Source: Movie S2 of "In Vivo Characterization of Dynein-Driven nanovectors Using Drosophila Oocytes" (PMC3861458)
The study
The authors inject 100 nm fluorescent polystyrene beads (fluospheres, FS) into living Drosophila oocytes and film them, to test whether short peptides on the bead surface can act as linkers to the motor dynein. The peptides are attached through a PEG spacer and are based on sequences that bind the dynein light chain LC8.

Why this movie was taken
It shows beads carrying the DIC peptide, from dynein intermediate chain (FS-PEG-DIC, labelled in red in the frames). Beads with PEG only are the control, in a separate movie. The oocyte expresses nls-GFP (green), which marks nuclei. Beads are in red; the brightest spots appear yellow to white, probably a display scale (not stated). Single panel; by the paper's convention for its figures, dorsal is up and posterior is right, so anterior is left. One image every 5 min, 20 frames; printed clock 00:30 to 02:05 (hh:mm). Filming starts about 30 min after injection. Scale bar 25 µm.

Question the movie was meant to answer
How are the DIC-peptide beads distributed in the oocyte, and does this change over time?

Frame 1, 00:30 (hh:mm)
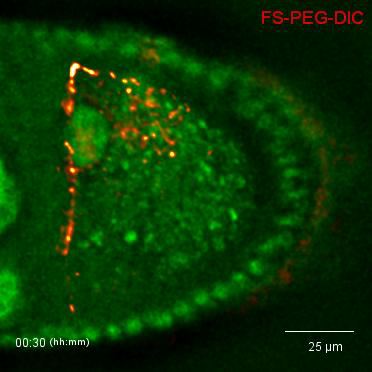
This is a Drosophila egg chamber, probably stage 9-10: nurse cells, with large nls-GFP-filled nuclei, lie anterior to the oocyte, and follicle cells wrap around it. The oocyte nucleus sits against the anterior margin on the dorsal side, the asymmetry that normally lets Gurken signalling specify dorsal fate. The granular signal in the ooplasm is probably yolk autofluorescence.

From other work, oocyte microtubules form a biased network, with minus ends enriched at the anterior and lateral cortex and plus ends more often toward the posterior. Dynein walks toward minus ends, helping to deliver cargoes such as bicoid and gurken mRNAs to the anterior. The experiment asks whether a DIC peptide, by binding LC8, can couple an inert bead to this motor.

Thirty minutes after injection, the beads are already strongly polarised. They line much of the anterior margin, flanking the nucleus, and are densest at the dorsal-anterior corner. A second population remains scattered in the dorsal cytoplasm posterior to the nucleus, while the posterior and most ventral ooplasm holds few. This fits dynein-driven capture at the anterior, with the scattered beads perhaps still near the injection site. One frame cannot separate transport from injection placement, flow or passive cortical sticking; later frames and the PEG-only control must.

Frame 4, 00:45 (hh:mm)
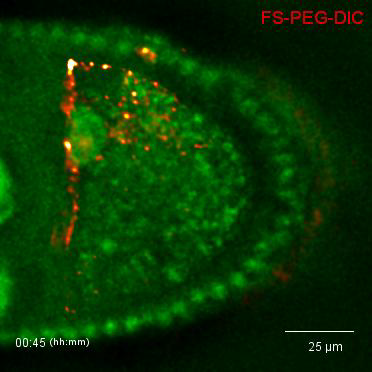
The oocyte holds beads at its anterior margin while its interior keeps moving. Over these 15 minutes the anterior line, including the dense dorsal-anterior corner and the beads flanking the nucleus, keeps its overall pattern, whereas dorsal beads behind the nucleus change arrangement in every frame. That contrast suggests retention at the anterior, whether by motor-dependent anchoring or passive cortical sticking.

The ooplasm is probably being stirred: a large granule, if it is the same one throughout, drifts several micrometres anteriorly relative to the margin. In other work, slow kinesin-1-dependent streaming does this at these stages, so bead displacement alone does not demonstrate dynein transport.

The dorsal pool looks somewhat sparser and dimmer by 00:45, but the anterior line shows no clear matching gain, and focus could contribute. Dynein runs last seconds, too brief for five-minute sampling. The remaining beads may lack productive motor engagement, or follow a microtubule network only weakly biased toward the anterior.

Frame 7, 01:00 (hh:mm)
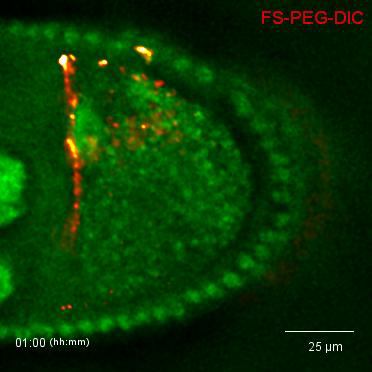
The oocyte now appears to be gaining beads at its anterior margin as its dorsal cytoplasm loses them. In this plane the pool behind the nucleus dims by about a quarter, stepwise from 00:45, while anterior signal rises by about a sixth. The largest gain is at the dorsal-anterior corner, where a compact spot brightens as the string of beads along the adjoining dorsal cortex shortens. The line ventral to the nucleus becomes nearly continuous by 00:55, and puncta start to occupy the bare stretch between the nucleus and the nurse-cell border.

The reciprocal change fits net movement to the anterior followed by retention, as expected if the DIC peptide recruits dynein through LC8. Streaming that delivers beads to a sticky cortex would look similar. A change of plane also contributes, since the oocyte nucleus narrows while a nurse-cell nucleus enlarges, so the amount transferred is uncertain.

The filling is not uniform: the line's ventral end fades, and only a few beads remain at the ventral corner. Beads probably reach the nearest dorsal margin first, as injected naive bicoid mRNA collects at the closest anterior or lateral cortex (PMC5125753).

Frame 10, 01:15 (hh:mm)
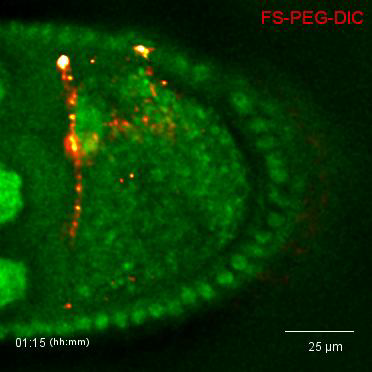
The oocyte is now redistributing beads within its anterior population more than it is adding to it: total anterior signal barely changes. The cluster against the margin beside the ventral part of the nucleus grows steadily from a narrow streak into a rounded mass, nearly doubling its signal, while the line ventral to it thins into separate puncta. A weaker, diffuse bead signal overlies the ventral part of the nucleus itself; nurse-cell nuclei lack it, so it is probably beads near the nuclear envelope just outside the plane. Beads may be gathering there by minus-end-directed transport, since other work places centrosomes beside the oocyte nucleus, although most microtubules grow from the anterior and lateral cortex (PMC4943857). Simple aggregation or a tilted margin would look similar.

The continuous ventral band therefore did not represent lasting, uniform filling. Nurse-cell and follicle-cell nuclei also change profile, so a focus shift probably contributes.

Behind the nucleus, the dorsal pool rearranges from frame to frame. Its total signal is about a fifth lower, mostly near the dorsal cortex, but it fluctuates and its brightest beads persist. At 01:15 two isolated beads appear in the central ooplasm and a few near the ventral side, which fits streaming or entry into the focal plane. Anterior enrichment thus coexists with a mobile, uncaptured fraction.

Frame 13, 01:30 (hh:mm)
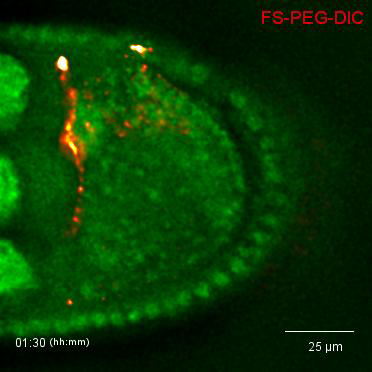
The oocyte retains its beads at the anterior margin, with the largest share of signal now in a nearly continuous streak beside the nucleus. There, separate puncta merge and the streak bows slightly toward the nurse cells. The ventral line stays in the same place but loses over a third of its signal, and the anterior total is unchanged, so this is again redistribution. It extends the local concentration noted at 01:15 and is compatible with dynein delivery toward minus ends near the nucleus. However, the nucleus fades while a dorsal nurse-cell nucleus enters the plane, so a different slice through the margin could explain much of the apparent gain.

Dorsal beads behind the nucleus reshuffle in every frame and some now also lie just dorsal to it, but the pool is draining from this plane: it loses about a third of its signal and most of its brightest beads. With no matching rise at the margin, capture there is not shown, and loss from focus is equally possible. The two central beads vanished by 01:20, and the posterior ooplasm stays nearly bare, so streaming has not visibly spread the pool through the cell.

A bright deposit persists at the dorsal surface, near the follicle layer and directly above this pool. It may mark the injection site, which could explain the dorsal bias without any motor.

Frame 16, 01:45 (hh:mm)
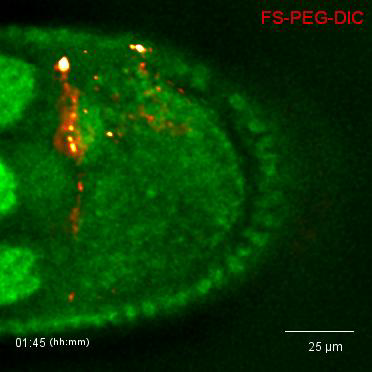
The oocyte keeps its beads at the anterior margin, but the streak beside the nucleus now looks less like a line and more like a coated surface. It spreads dorsally and broadens there from about 2 to 5 µm, becoming a diffuse sheet bulging toward the nurse cells, with a few bright clumps persisting inside it. Because total anterior signal rises only slightly and the nurse-cell nuclei also change profile, the plane probably grazes a curved anterior cortex more obliquely, so the broadening need not mean more beads arrived. The ventral line stays in place but blurs, and a gap opens beside the nuclear cluster, again arguing against uniform capture.

Behind the nucleus, the dorsal pool reshuffles at an almost constant level, so the draining seen by 01:30 has paused in this plane. One bead cluster, if the same throughout, approaches the nucleus by about 5 µm between 01:35 and 01:45. That net rate, about 8 nm/s, is far below the roughly 0.8 µm/s of dynein-dependent bicoid particles (PMC5125753), so it would imply intermittent runs or slow streaming. A few ventral beads appear and vanish between frames, consistent with a mobile, uncaptured fraction.

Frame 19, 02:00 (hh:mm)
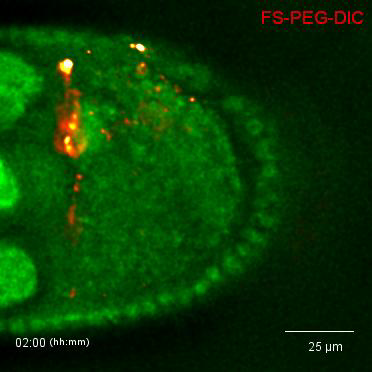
The oocyte keeps its captured beads at the anterior margin, and the sheet beside the nucleus widens further, by about 2 µm, and brightens. Its rim also sharpens into a partly closed contour that curves toward the nucleus ventrally. This supports beads coating a curved anterior surface cut obliquely, rather than a solid mass, although beads bound near the nuclear envelope could look similar.

Behind the nucleus, the dorsal pool breaks up into faint haze and separate puncta by 02:00, falling modestly, mainly at 01:50. Anterior signal meanwhile rises by about a sixth, more than the pool loses here, so the pool visible in this plane cannot account for the gain alone. Beads could arrive from elsewhere in the oocyte, or the plane could simply cut more of the coated surface. The cluster followed earlier creeps only about 2 µm closer, then dims and elongates, so it shows no sustained directed run.

The ventral line and its gap persist. One bead cluster at the ventral-anterior corner dims but remains detectable, suggesting weak retention even there. The posterior ooplasm remains nearly bare.

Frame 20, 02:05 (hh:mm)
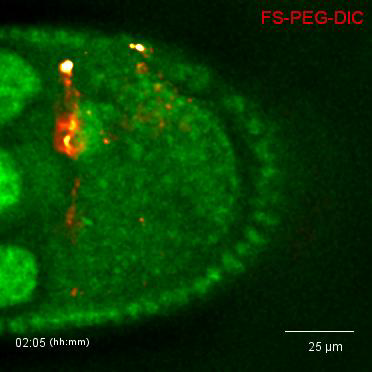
The oocyte ends the movie with its DIC beads still held at the anterior margin and its free beads still moving. The sheet beside the nucleus loses signal dorsally but keeps its bright, curled ventral part. Over five minutes this could be beads rearranging or a slightly different cut through the curved surface, so it is not evidence of release. The ventral line blurs in place, and the ventral-anterior cluster persists.

Dorsal beads behind the nucleus reshuffle again, with no more dimming than between earlier frames. The cluster nearest the nucleus is compact again and no closer, while a bead appears in the central ooplasm, as expected from streaming or entry into the plane.

Across the movie, anterior enrichment was present from the start and grew: the margin's share of the bead signal in this plane rose from a little under half to about 85%, as the dorsal pool lost roughly three quarters of its signal. Posterior ooplasm stayed nearly bare. This is consistent with dynein coupling through LC8, but delivery and anchoring are inferred, and the drifting plane makes these shares approximate. The PEG-only control must exclude injection bias, flow and passive sticking.

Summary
In a Drosophila oocyte, microtubule minus ends are known to be enriched at the anterior and lateral cortex (PMC4943857), so a cargo coupled to dynein should gather at the anterior. DIC beads already lined much of the anterior margin at 00:30, 30 minutes after injection, with a second pool in the dorsal cytoplasm behind the nucleus. From 00:45 to 01:00 anterior signal rose, most at the dorsal-anterior corner, as the pool thinned, as net delivery followed by retention would predict. From 01:00 to 01:45 the anterior population mainly redistributed: signal concentrated beside the nucleus and broadened into a sheet, while the ventral line became sparse and gapped. Anterior signal rose again by 02:00. The dorsal pool kept rearranging and lost about three quarters of its signal by 02:05, so the margin's share in this plane climbed from a little under half to about 85%. The focal plane shifted throughout, as nurse-cell nuclei entered and changed profile, so these are not reliable amounts. Bead movements probably combine slow streaming with any motor-driven motion. Posterior ooplasm stayed nearly bare. Dynein engagement itself is inferred.

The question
The distribution is clear: DIC beads are enriched at the anterior margin, strongest at the dorsal-anterior corner and later also beside the nucleus, with a mobile dorsal pool and few beads elsewhere (00:30 to 02:05). It does change: bead signal shifts toward the margin and away from the pool, but the drifting plane prevents measuring transfer, and most polarisation preceded filming.

The authors' other movies narrow the causes. PEG-only beads (Movie S1) stay scattered in the ooplasm without an anterior line, although some clumps end near the margin. When both kinds are co-injected (Movie S3), DIC beads line the margin at 00:30 while PEG-only beads remain scattered behind it, which argues against injection site or flow alone. With colcemid (Movie S6), DIC beads stay scattered, so the pattern needs microtubules. With P1H4 (known from other work as a dynein heavy-chain antibody; Movie S7), many beads are scattered, but a group still collects at the anterior by 01:12, so the block looks incomplete. Together these support dynein coupling; none of these movies shows that retention at the margin needs the motor, and bicoid mRNA is anchored there independently of microtubules (PMC5125753).

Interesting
1. Beads beside the nucleus form a sheet bulging toward the nurse cells, with a curled contour (01:45, 02:05). They could coat a curved cortex, cluster at nuclear-associated microtubules or, as a guess, surround a ring canal. DIC beads also condense into compact masses at the anterior margin in Movie S3, and beads with another peptide collect between the nucleus and the nurse cells in Movie S4, so a change of plane is unlikely to be the whole explanation. Confidence in the structure is low. Z-stacks with actin, membrane and microtubule markers would distinguish these.

2. Beads at the dorsal-anterior corner begin as an L-shaped line extending along the dorsal cortex (00:30) and become one compact, bright spot by about 01:15, while the dorsal cortical line almost disappears. This could mean cortical beads gather or aggregate at the corner. Confidence is moderate for the change and low for the cause, given focus. Faster volumetric tracking, with and without dynein inhibition, would test it.

3. The mobile dorsal pool scarcely spreads posteriorly in 95 minutes. PEG-only beads in Movie S1 also stay mostly in one region for 95 minutes, so this confinement does not require the peptide and probably reflects weak local mixing. Confidence is moderate within these planes. Injecting beads at other sites, and tracking them after kinesin-1 loss or microtubule depolymerisation, would test it.

